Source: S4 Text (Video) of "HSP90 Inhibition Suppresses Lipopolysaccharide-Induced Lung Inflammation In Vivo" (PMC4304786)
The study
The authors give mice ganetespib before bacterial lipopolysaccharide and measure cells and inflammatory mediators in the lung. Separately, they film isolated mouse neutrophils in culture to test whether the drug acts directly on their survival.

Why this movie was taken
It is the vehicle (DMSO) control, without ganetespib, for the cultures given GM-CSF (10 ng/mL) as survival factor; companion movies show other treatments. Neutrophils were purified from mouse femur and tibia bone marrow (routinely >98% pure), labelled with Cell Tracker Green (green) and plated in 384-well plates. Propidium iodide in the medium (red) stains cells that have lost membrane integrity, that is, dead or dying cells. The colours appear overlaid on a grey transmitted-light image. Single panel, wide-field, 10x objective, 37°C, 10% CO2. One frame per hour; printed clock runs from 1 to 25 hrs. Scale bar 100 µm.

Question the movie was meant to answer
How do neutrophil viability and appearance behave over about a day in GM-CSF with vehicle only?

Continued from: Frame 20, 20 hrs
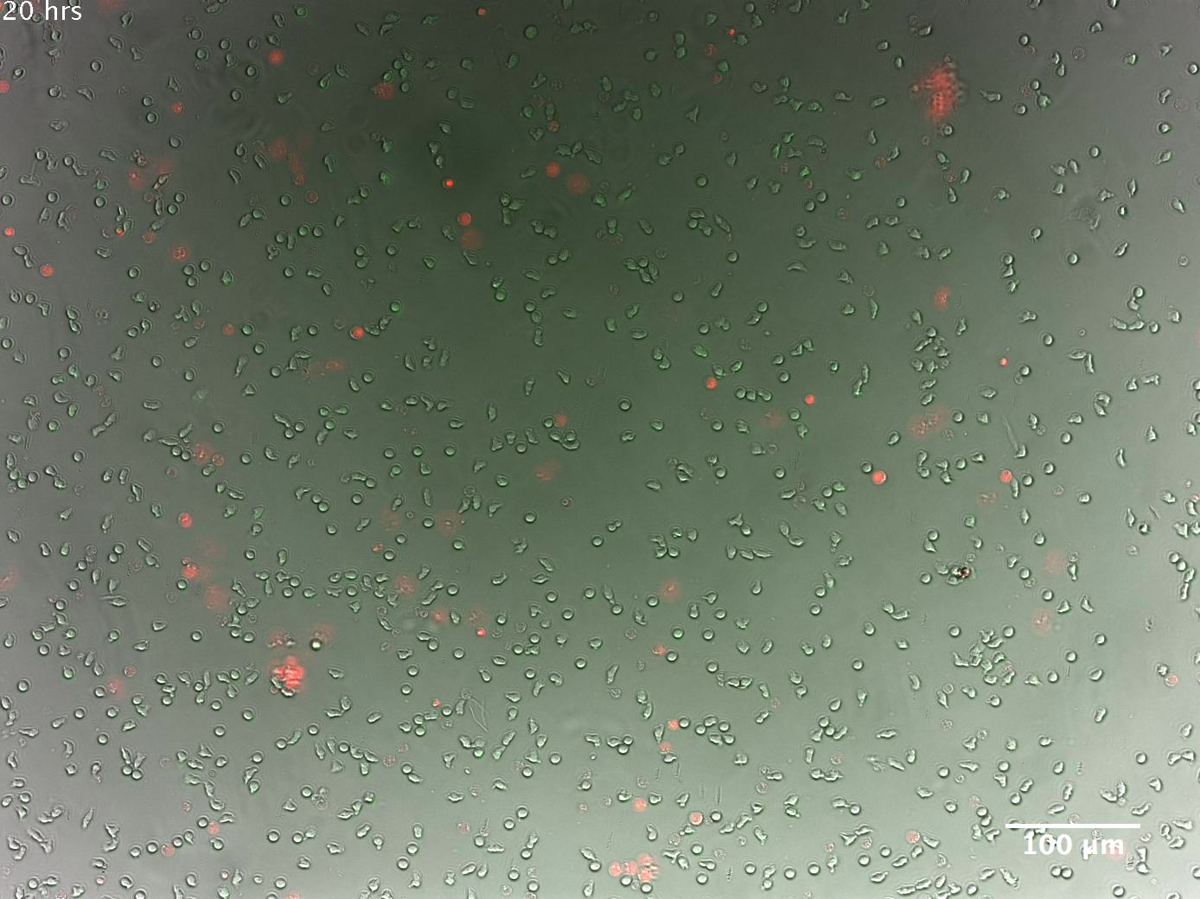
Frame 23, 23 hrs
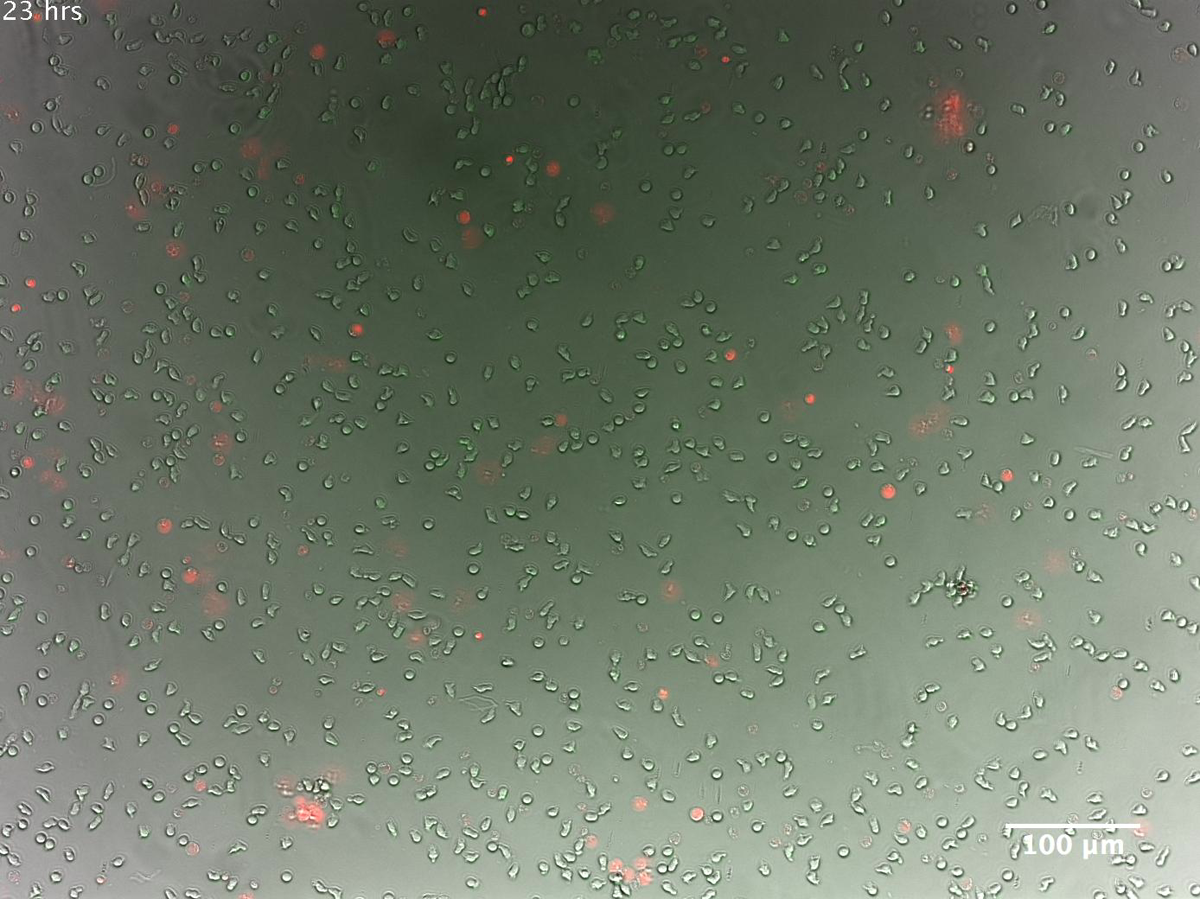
Live neutrophils probably still carry the dead, and they gather again around the small dark-rimmed body that drew a brief knot of cells at 18 h. That body had a loose group of intact cells nearby at 20 h. By 21 h it lies among neutrophils roughly 80 µm away, then it backtracks about 40 and 30 µm as the cells around it tighten from 22 h. At 23 h it sits in a tight rosette of intact cells. The repeat suggests something local to this body, such as attractants or a sticky surface, as in swarming; the rosette may also be early clearance, but uptake is unresolved.

The large clump in the denser region moves about 70 µm, then 30, then almost stops as intact cells crowd against it. Slowing could reflect opposing pulls or a firmer hold on the plate. A nearby-field corpse pair stays fixed throughout, again arguing against bulk flow.

Propidium iodide shows no wave of death, and several displaced spots are probably old corpses. Most neutrophils remain membrane-intact at 23 h, and round ones are now fewer than at 20 h, so polarisation rises again while GM-CSF is still present.

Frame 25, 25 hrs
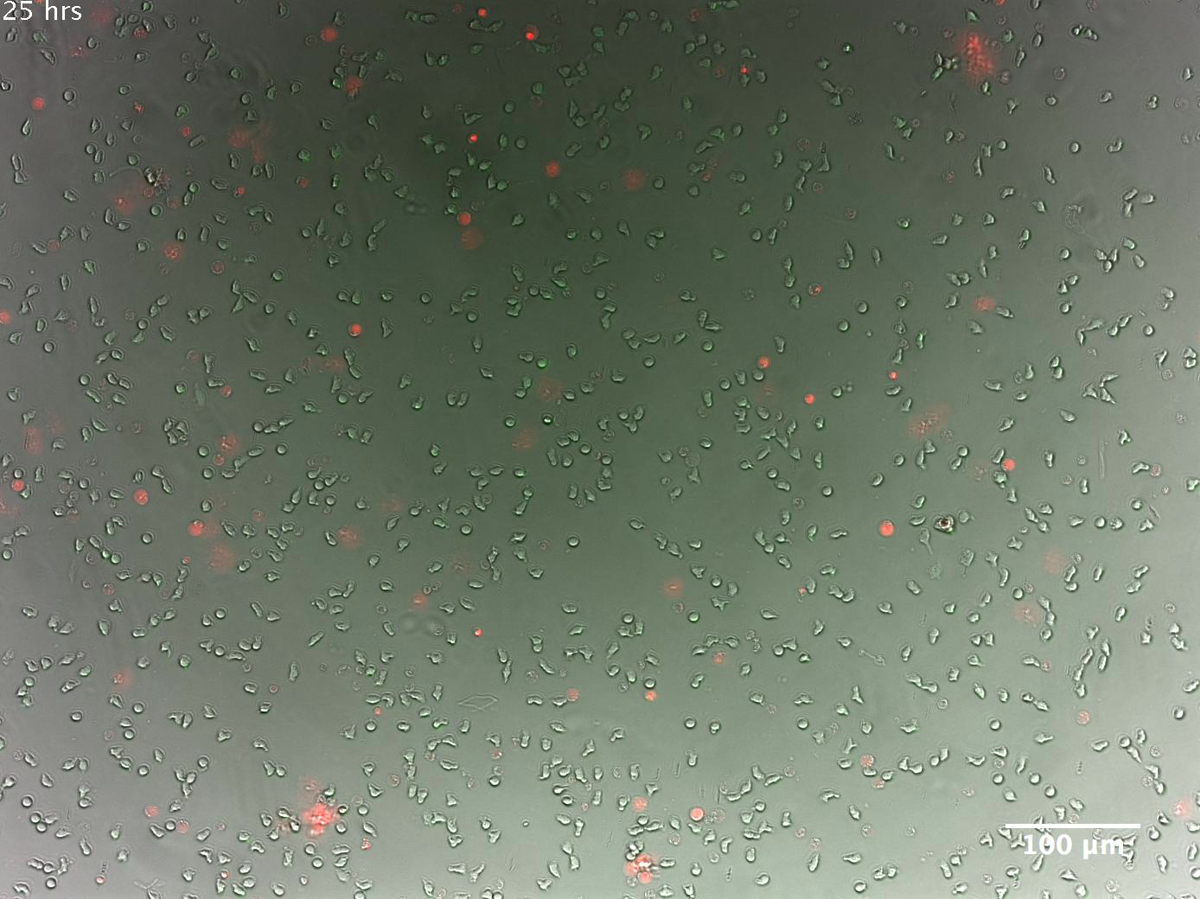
Most neutrophils remain membrane-intact and mobile after a day, and elongated or angular cells now outnumber round ones more clearly than at 23 h. GM-CSF plus vehicle thus supports a largely viable, active population. Propidium iodide shows no wave of death; one compact signal that appears at 24 h and persists at 25 h is probably a new death. Pale granular ghosts with little or no stain lie scattered among the live cells, many more than at 5 h, so losses are undercounted and early apoptosis is unseen. How much survival GM-CSF adds needs an untreated culture.

The rosette was transient. By 24 h its refractile body lies roughly 70 µm away beside a compact corpse with only a few intact cells, then shifts about 20 µm and ends against one or two cells. Transport or uptake is possible, but stable clearance is not shown. The crowd around one large clump thins at 24 h, then several intact cells press against it again at 25 h.

Several corpses in one area move 25-45 µm in similar directions during the last hour, including a compact-diffuse pair that keeps its spacing. A gentle local current could do this, but corpses across the rest of the field move in differing directions or stay fixed, so no field-wide flow is carrying them.

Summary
Bone-marrow neutrophils cannot divide and tend towards apoptosis; in other work, GM-CSF signals through JAK2-STAT5 (PMC7296727) and tumour-derived G-CSF/GM-CSF delays neutrophil apoptosis through PI3K-Akt and Mcl-1 (PMC11633501). Here most death came early. Propidium iodide-positive spots rose from about 15 at 1 h to 54 at 5 h and about 60 at 6-7 h, then stayed level to 25 h. Cells excluding the dye fell from roughly 940 to 800 by 5 h and stayed near 750, a count that includes some ghosts. The early rise is probably damage from isolation and plating. Later deaths were sporadic, but pale granular ghosts with little stain accumulated, so losses continued unseen. Intact cells rearranged every hour, probably by actin-driven crawling. Their shapes went from mixed at 1 h to mostly round at 5 h, mixed at 14 h, and largely elongated or angular at 20-25 h: early activation may have subsided before a slower polarisation. Intact cells gathered round dead material from the first hour, and round one refractile body at 18 h and again at 22-23 h. Corpses moved in differing directions while neighbours stayed fixed, so live cells probably moved them, although local currents remain possible.

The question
With GM-CSF and vehicle, most neutrophils keep intact membranes for a day, change position and shape, and become more polarised late on. The movie answers the descriptive question clearly for membrane integrity and appearance, but only partly for viability. Comparing 1, 5, 14 and 25 h shows the early rise and later plateau of stained cells; comparing 5 h with 20 and 25 h shows the shape change. Early apoptosis is invisible to propidium iodide, faded corpses escape counting, and hourly frames cannot trace individual cells. The companion vehicle culture in G-CSF also rises early and then levels off, so that pattern is not special to this well. The companion GM-CSF culture with ganetespib rises early too, but its stained spots keep increasing, from about 115 at 7 h to 135-150 late on. One field per condition, with brighter staining in the companions, makes this only a hint of a drug effect. An untreated culture would be needed to show what GM-CSF or DMSO adds.

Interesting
1. Neutrophils round up by 5 h, then polarise by 20-25 h. Handling activation may fade before GM-CSF priming, adhesion or accumulated mediators act. The trend is clear, its cause unknown. Test by scoring shape with and without GM-CSF, replacing the medium, and imaging every 30 s with actin or β2-integrin inhibitors.

2. Dead material moves and gathers intact cells, at 1-8 h near the dim edge and at 18 and 22-23 h around one small body. This could be swarming, sticky dragging or attempted clearance. Movement is certain; live-cell transport is likely, because corpse directions differ across the field, though one group moved together at 24-25 h. Test with inert beads, BLT1 blockade, DNase and confocal imaging of labelled corpses.

3. Corpses diverge: in a stationary pair, both compact at 5 h, one remains compact to 25 h while the other is diffuse by 8 h; another cell swells before it stains at 12 h, and others end as pale ghosts. Different death routes, nuclear breakdown or NET-like release could explain this. The divergence is clear, the mechanism a guess. Test with annexin V, caspase-3 and citrullinated-histone staining, plus caspase or PAD4 inhibitors.

